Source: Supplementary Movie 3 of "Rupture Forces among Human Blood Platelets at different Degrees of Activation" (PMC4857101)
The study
The authors use atomic force microscopy to measure adhesion between single human platelets. To choose coatings for the cantilever and substrate, they compare how washed platelets from healthy donors respond to glass coated with poly-L-lysine, Horm collagen, fibronectin or collagen G.

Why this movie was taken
It is one of four calcium-imaging movies, one per coating. The supplement lists this one as fibronectin (50 µg/ml); the coating is not printed in the frames, so it rests on the movie number. Platelets were loaded with the calcium indicator Fluo-4 AM and a drop of suspension was pipetted onto the coated glass-bottom dish at room temperature. Single-panel confocal movie: Fluo-4 signal is shown on a low-to-high colour scale (dark blue through purple, red and orange to white), over a grey image that appears to be transmitted light. The printed clock (min:s) runs from 0:00 to about 15:00, roughly 6.6 s per frame. Scale bar 10 µm.

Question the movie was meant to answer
How do calcium signal and shape behave in platelets in contact with this coating over 15 min?

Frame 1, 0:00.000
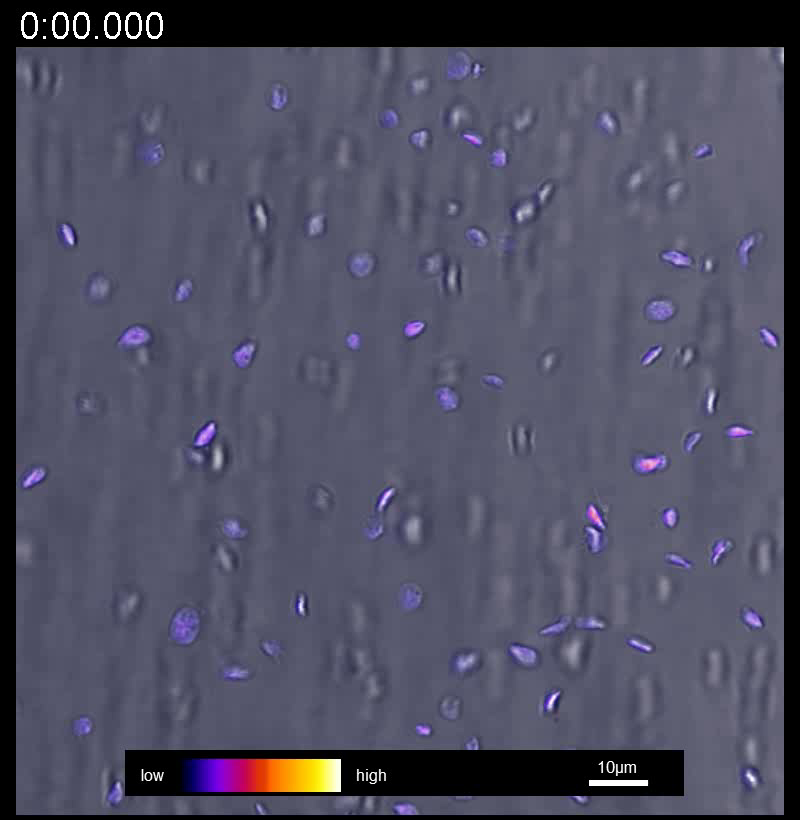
These are human platelets, anucleate cell fragments that a marginal coil of microtubules holds as discs a few micrometres wide. At rest, pumps keep cytosolic calcium low by exporting it or loading it into the dense tubular system. In other studies, platelets bind fibronectin through integrins α5β1 and αIIbβ3, whose signalling through Src kinases, Syk and PLCγ2 can release stored calcium and open store-operated entry. Calcium and actin remodelling together then drive filopodia, spreading and secretion. The experiment asks how strongly a fibronectin surface alone engages this machinery over 15 minutes.

The population is still arriving and looks mostly quiescent. Many platelets are blurred and hang above the focal plane, so their missing Fluo-4 signal says nothing about their calcium. Most of those at the surface report low calcium and have smooth outlines: faint ovals, probably discs lying flat, and narrow spindles, probably discs seen on edge. A few report more, notably a tapered cell touching a neighbour, with a fine filopodium-like thread beside the pair, and an elongated cell nearby. These may have responded to early contact or been activated during washing. Fluo-4 is not ratiometric, so cell thickness and dye loading could explain the smaller differences between cells.

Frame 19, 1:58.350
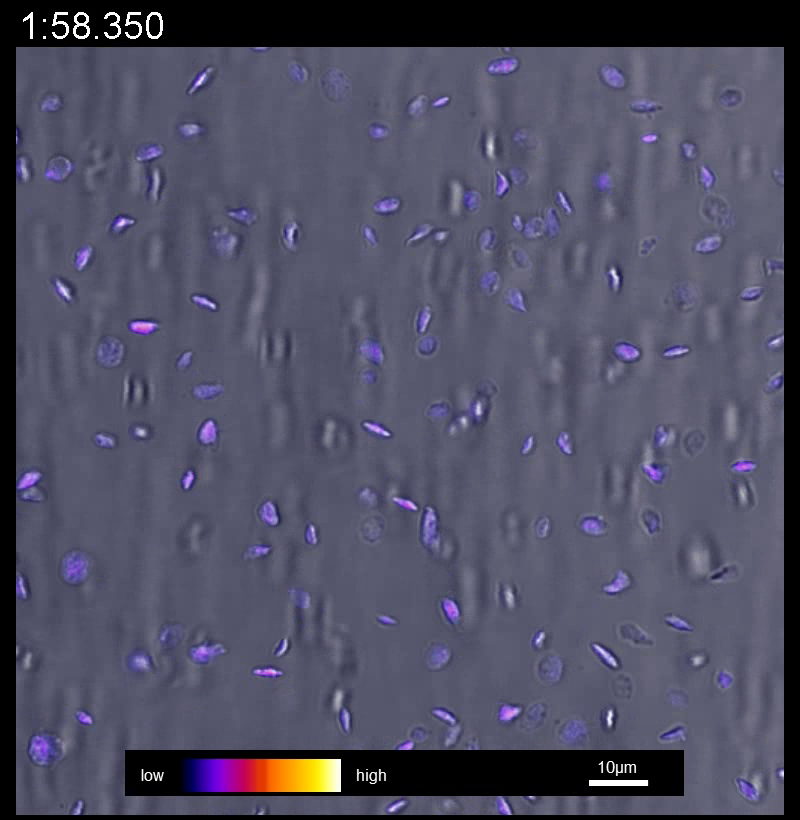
Fluo-4 gives no sign of a population-wide calcium response after two minutes: platelets are mainly settling on the surface and holding on weakly. More of them now lie in focus, but most keep changing place or drift out of view, so few bonds are firm.

The two brightest cells from the start do stay. The tapered one turns from a spindle into a rounder outline within about 20 s and becomes a low-signal disc that keeps its place, with a long fine thread visible again at 1:12 and 1:25, probably a filopodium or membrane tether. The elongated one becomes a flat, angular cell with one brighter ridge and also holds its site. Both report less signal once flat, so their early brightness may owe as much to edge-on thickness as to calcium.

One platelet left of centre stays put while alternating between a narrow spindle and a broader oval, probably a disc rocking on a small adhesive patch; a short thread hangs from it. It too reports more signal when narrow, which supports orientation as part of the flicker. Integrin engagement with fibronectin could hold these cells without yet triggering strong store release.

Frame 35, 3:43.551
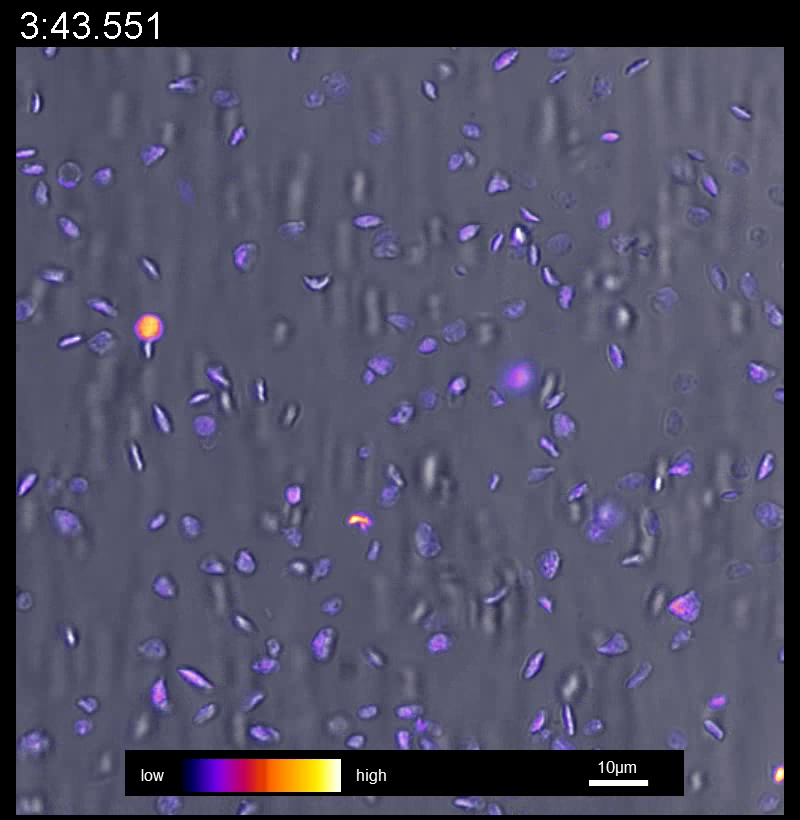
A few platelets now raise calcium strongly while the population stays low, so the response is starting cell by cell rather than as a wave. The clearest case is a cell on the left. It sits for at least a minute as a low-signal disc, then climbs in place from about 3:23 and nears saturation at 3:43 as a round, blurred-edged body. A second platelet, just below centre, has also been settled and faint since about 3:00 and changes from a disc to a dome by 3:30; its Fluo-4 signal then jumps almost to saturation within 7 s at 3:43. In both, contact came well before the calcium rise, which fits slow integrin signalling ending in store release. Ballooning with sustained calcium is known in procoagulant platelets, but one bright frame cannot show that for the round cell.

A large platelet low on the right comes into focus broad and weakly labelled at 2:31 and is tapered and moderately brighter 7 s later, later widening to a triangle. That change is so quick that tipping on edge may explain part of the rise. A small cell near the bottom fires briefly around 2:57. A blurred bright cell above the surface suggests that some calcium rises precede firm contact with fibronectin.

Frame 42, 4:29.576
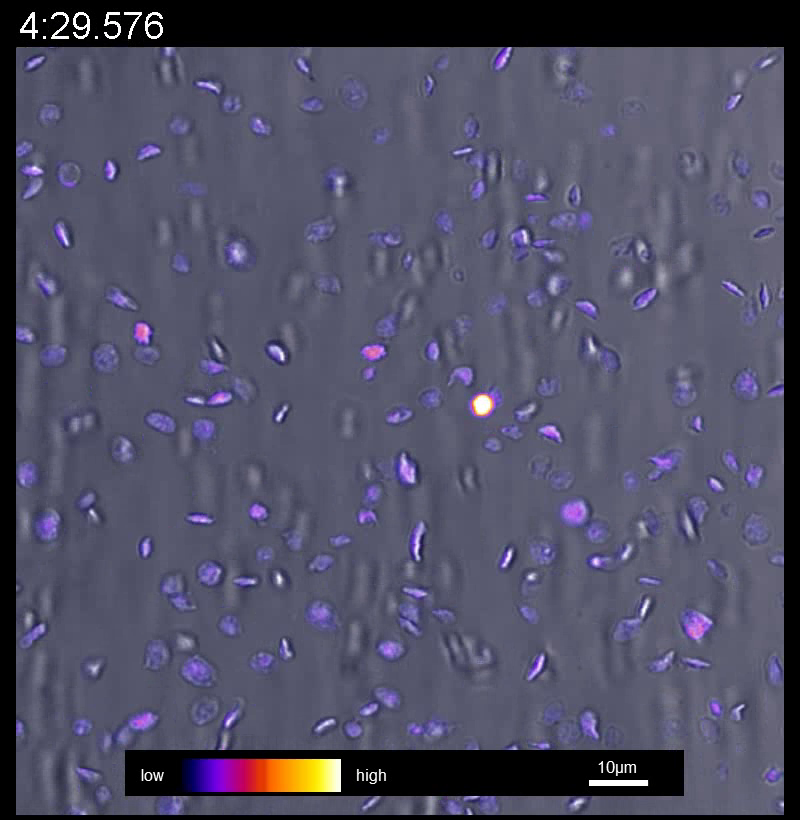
Calcium responses on this surface now look mostly like separate, short pulses. A platelet already settled left of centre goes from low to strongly raised Fluo-4 signal in under half a minute, then fades over the next 20 s while the small cell beside it stays low. A crescent-shaped platelet just below centre also dims almost to the level of its neighbours. Fast store release followed by pump clearance would explain this.

The round, bright cell on the left loses most of its signal and becomes small and irregular, which weakens my earlier procoagulant suggestion. The triangular platelet keeps a moderate signal, so its response is more prolonged.

The blurred bright cell probably settles into focus as a compact sphere and saturates the scale for at least 20 s, although it still shifts position. Its calcium was high before firm adhesion, perhaps through prior activation or membrane damage. A platelet that comes to lie against it shows no strong rise, so there is no sign yet of local recruitment by released ADP or thromboxane.

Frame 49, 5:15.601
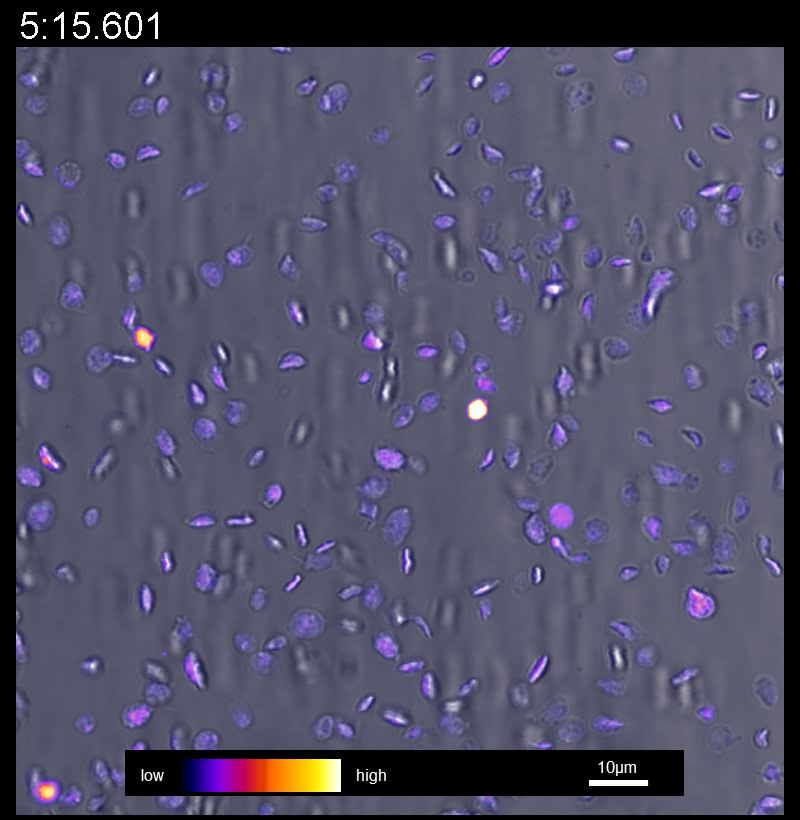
Individual platelets now show calcium responses that can return or persist, while most of the population stays low. The small, irregular cell on the left, which had dimmed earlier, holds a moderate Fluo-4 signal until 4:42, then climbs to saturation within about 13 s and stays near it for some 15 s, easing slightly by the end as its outline becomes angular. This revises my short-pulse picture: repeated store release, perhaps reinforced by store-operated entry, fits better there. The pulsing platelet left of centre does fall back close to its neighbours.

The large triangular platelet keeps its raised signal but slides about 4 µm and rounds up, so sustained calcium has not yet produced firm anchorage or broad spreading. The compact sphere remains saturated, suggesting failed calcium clearance or membrane damage. Another round platelet settles into focus, smooth and evenly labelled at a moderate level; it may be swollen, but procoagulant conversion is unproven.

A cell at the lower left turns bright in the last 15 s, far from the other strong responders, again favouring independent triggering.

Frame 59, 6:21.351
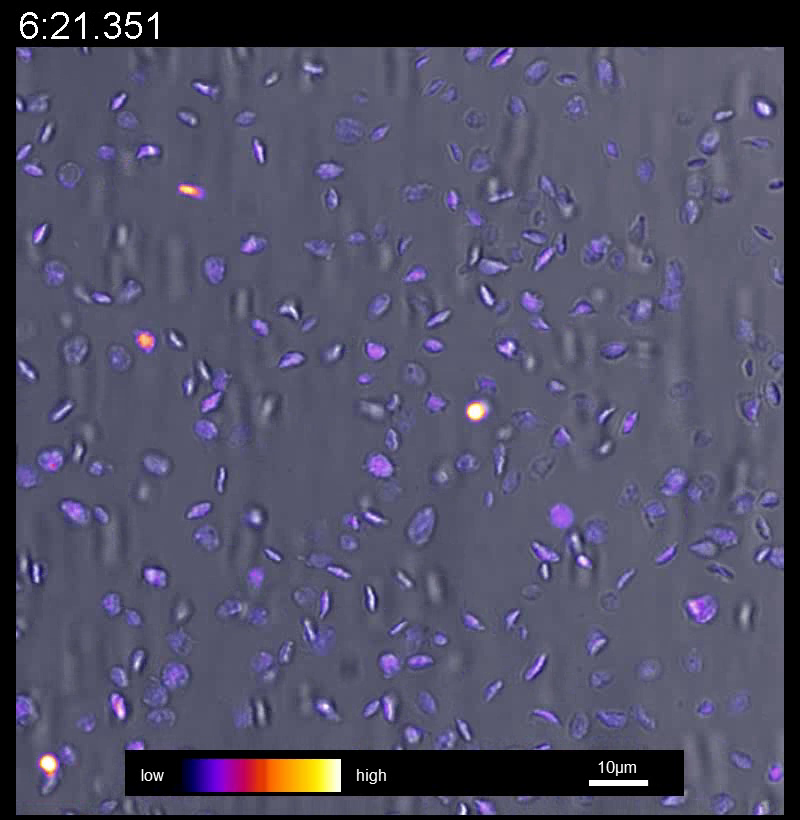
Store release in some platelets now seems to be cycling. The irregular cell on the left saturates around 5:35, dips, peaks again about half a minute later and falls once more by 6:21, all without moving. This supports my idea of repeated release: in other studies, cytosolic calcium oscillates as IP3 receptors release stores and SERCA pumps refill them. The platelet left of centre that pulsed at 4:03 has moved a few micrometres and fires again at 5:22, so it too is a repeater; a disc between it and the sphere brightens weakly one frame later, while a closer cell above the sphere does not, so released agonist is only a possibility. A faint platelet in the lower left quarter fires only briefly, rising within about 7 s and largely fading 13 s later. A spindle at upper left jumps almost to saturation in the last 7 s.

The bright lower-left cell instead saturates within 13 s and stays there as it rounds up and shifts about 4 µm, so calcium entry may be outpacing clearance, or its membrane may be leaking. The compact sphere also stays saturated.

The large triangular cell dims by the end, probably regaining calcium control. Most platelets remain low and mobile, so fibronectin still triggers few of them.

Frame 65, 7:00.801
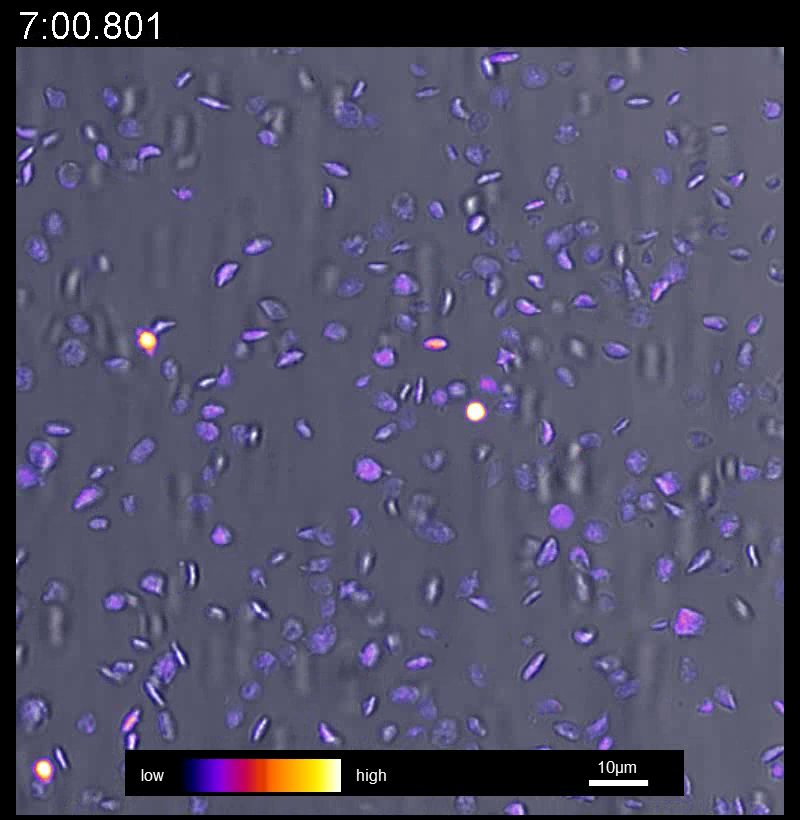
Store release continues to cycle in the irregular cell on the left, which stays put while its Fluo-4 signal peaks around 6:34, dips, then saturates again from 6:54. This adds cycles to the repeated-release idea, with SERCA probably refilling stores between peaks. The bright spindle at upper left instead fades within about 20 s and ends small and spiky, so reshaping outlasts its calcium pulse.

An oval platelet above the compact sphere starts a new rise at about 6:41. Its signal climbs while the cell is still broad, so its later narrowing cannot explain the onset. A smaller cell beside the sphere rises weakly at about the same time while others nearby stay low, leaving released agonist possible but unproven.

The large triangular cell becomes angular, shifts about 3 µm and brightens modestly, so I was early in suggesting that it had regained calcium control. Near the centre, a platelet takes on a star shape with short filopodium-like points at low signal: cytoskeletal remodelling may need only a small or earlier calcium rise. Most platelets remain low and unspread.

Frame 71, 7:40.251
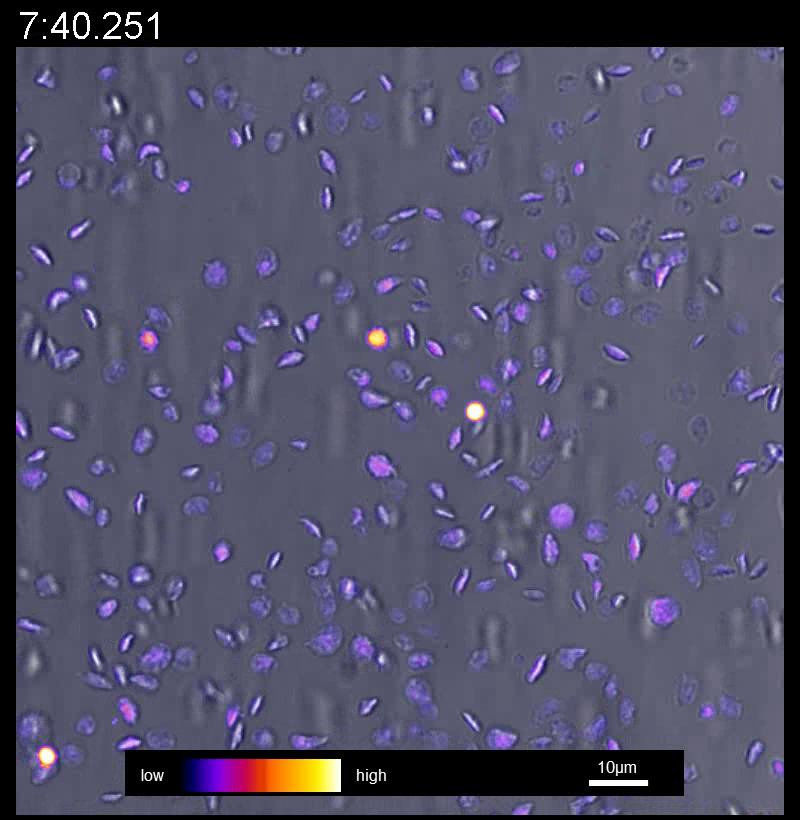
Store release keeps recurring in a few platelets while most stay quiet. The irregular cell on the left dims and then saturates again at 7:27, about half a minute after its previous peak, and is fading by 7:40. The small spiky cell at upper left fires a second time around 7:20, so its earlier pulse was not its last; SERCA probably refilled its stores in between.

The strongest response comes from the platelet left of the compact sphere that had already fired at 4:03 and 5:22. Its calcium jumps within one frame at 7:07, saturates by 7:13, eases and saturates again at 7:27–7:33, then declines as the cell ends compact and round, perhaps through actomyosin contraction. Two releases in quick succession, perhaps with calcium entry, would fit this longer response. Its oval neighbour had fired first and returns to low signal by about 7:20, just as a small cell beside the sphere starts a brief rise. ADP would cross these few micrometres in under a second, so the staggered onsets suit independent triggering or slow secretion better than simple diffusion.

The large triangular cell slides about 4 µm and rounds up again, so it remains poorly anchored.

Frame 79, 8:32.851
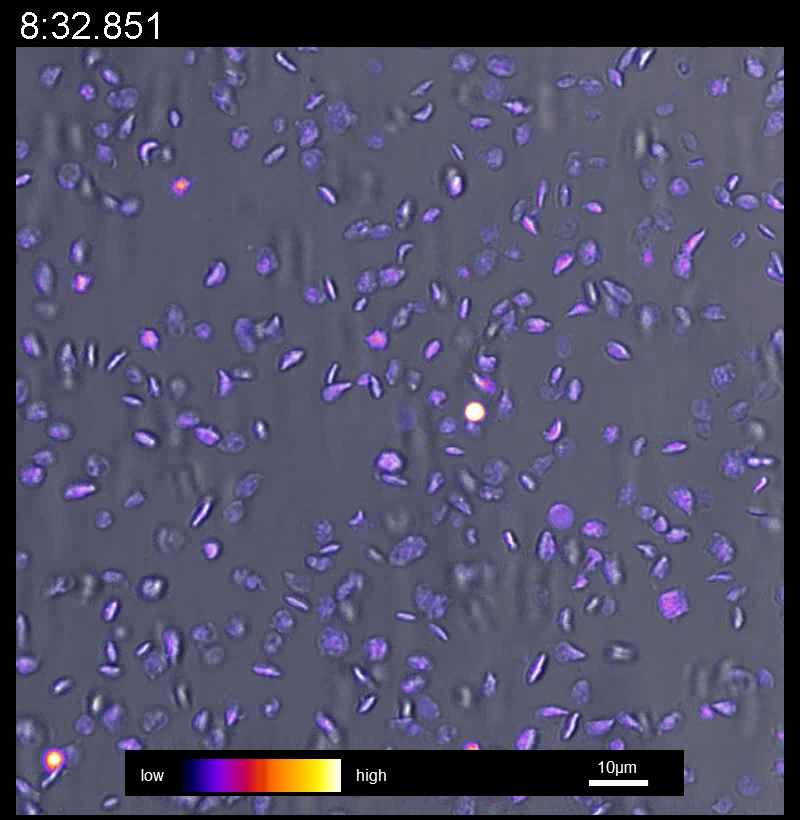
Store release still recurs in the few responsive platelets, but one oscillator is weakening. The irregular cell on the left peaks again around 7:59, keeping its roughly half-minute rhythm. This peak stays below saturation, and the cell has no clear follow-up by 8:32; partial store depletion or stronger calcium clearance could explain that. The small spiky cell at upper left fires a third time around 8:26, on a slower cycle of about a minute, so each platelet seems to set its own pace.

The recently saturated platelet left of the sphere loses calcium slowly, over about 45 s, and looks spiky rather than smoothly round, suggesting that filopodia form as its signal falls. A spindle just below it fires briefly at 7:59, and a cell touching the sphere rises by 8:26. Released agonist remains possible, but most neighbours stay low.

The compact sphere stays fixed and saturated, consistent with failed calcium control. The large cell turns blocky but still shifts about 2 µm, so fibronectin has not spread it.

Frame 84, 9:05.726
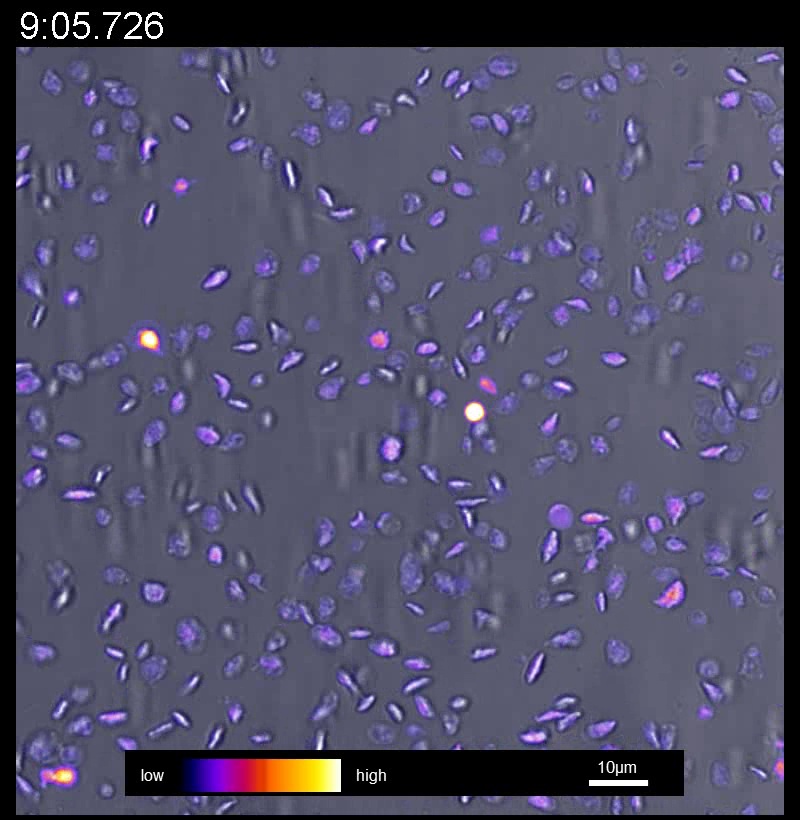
Store release has not run down in the irregular cell on the left: its signal stays low to moderate, then jumps to saturation by 9:05, about a minute after its previous peak. My earlier note that this oscillator was weakening was premature; its interval has lengthened, perhaps because SERCA needed longer to refill the stores. The small spiky cell at upper left does the opposite, firing again at 8:39 and 8:59, only about 20 s apart, so pace can change within one platelet.

The spiky platelet left of the compact sphere also fires again, nearing saturation by 8:39 and mostly fading within 7 s. This is much briefer than its 7:07 response, so clearance still works there. The platelet touching the sphere dims, then rises again by 8:59, while most neighbours stay low.

The large cell changes from a block to a half-moon as its Fluo-4 signal rises. Renewed calcium may drive contraction, though tilting could concentrate the dye. The bright lower-left cell seems to gain a second lobe at 8:52. A dim, elongated platelet had lain against it there just before, so this neighbour has most likely fired; direct contact makes local recruitment plausible, though one event cannot prove it. Most platelets remain low and unspread.

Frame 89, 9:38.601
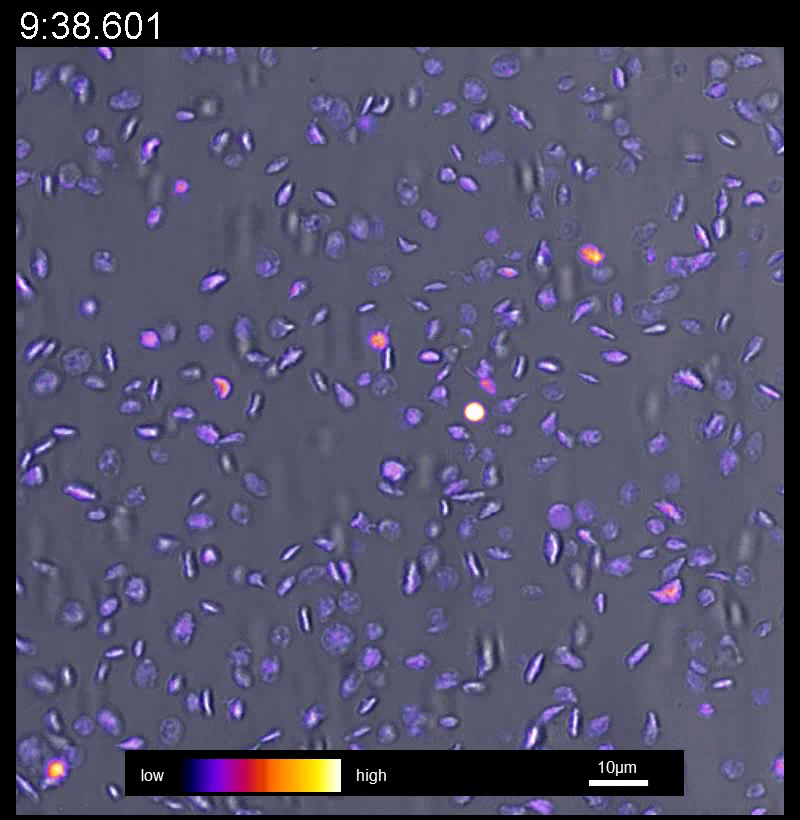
Fresh store release is now recruiting platelets that had stayed quiet on fibronectin for minutes, alongside the established oscillators. A crescent-shaped cell right of the irregular left-hand cell is already curved while its Fluo-4 signal is low, then saturates within about 7 s at 9:25 and starts fading by 9:32. Its shape change therefore came before this pulse, although tilting could also make it look curved. At upper right, a faint oval seen at the same site just before jumps to high signal by 9:38, too abruptly for thinning or dye loading to explain. These two cells are far apart, again favouring independent triggering.

The spiky platelet left of the sphere climbs more slowly to another peak at 9:32, roughly 50 s after its last, so its stores have probably refilled; a fine process now projects from its upper edge. The irregular left-hand cell fades over about 20 s. The platelet attached to the lower-left cell dims to a pale tail, which supports a brief response in that neighbour; the main body also eases below saturation but stays high. The half-moon cell keeps its raised signal without spreading, and most platelets stay low.

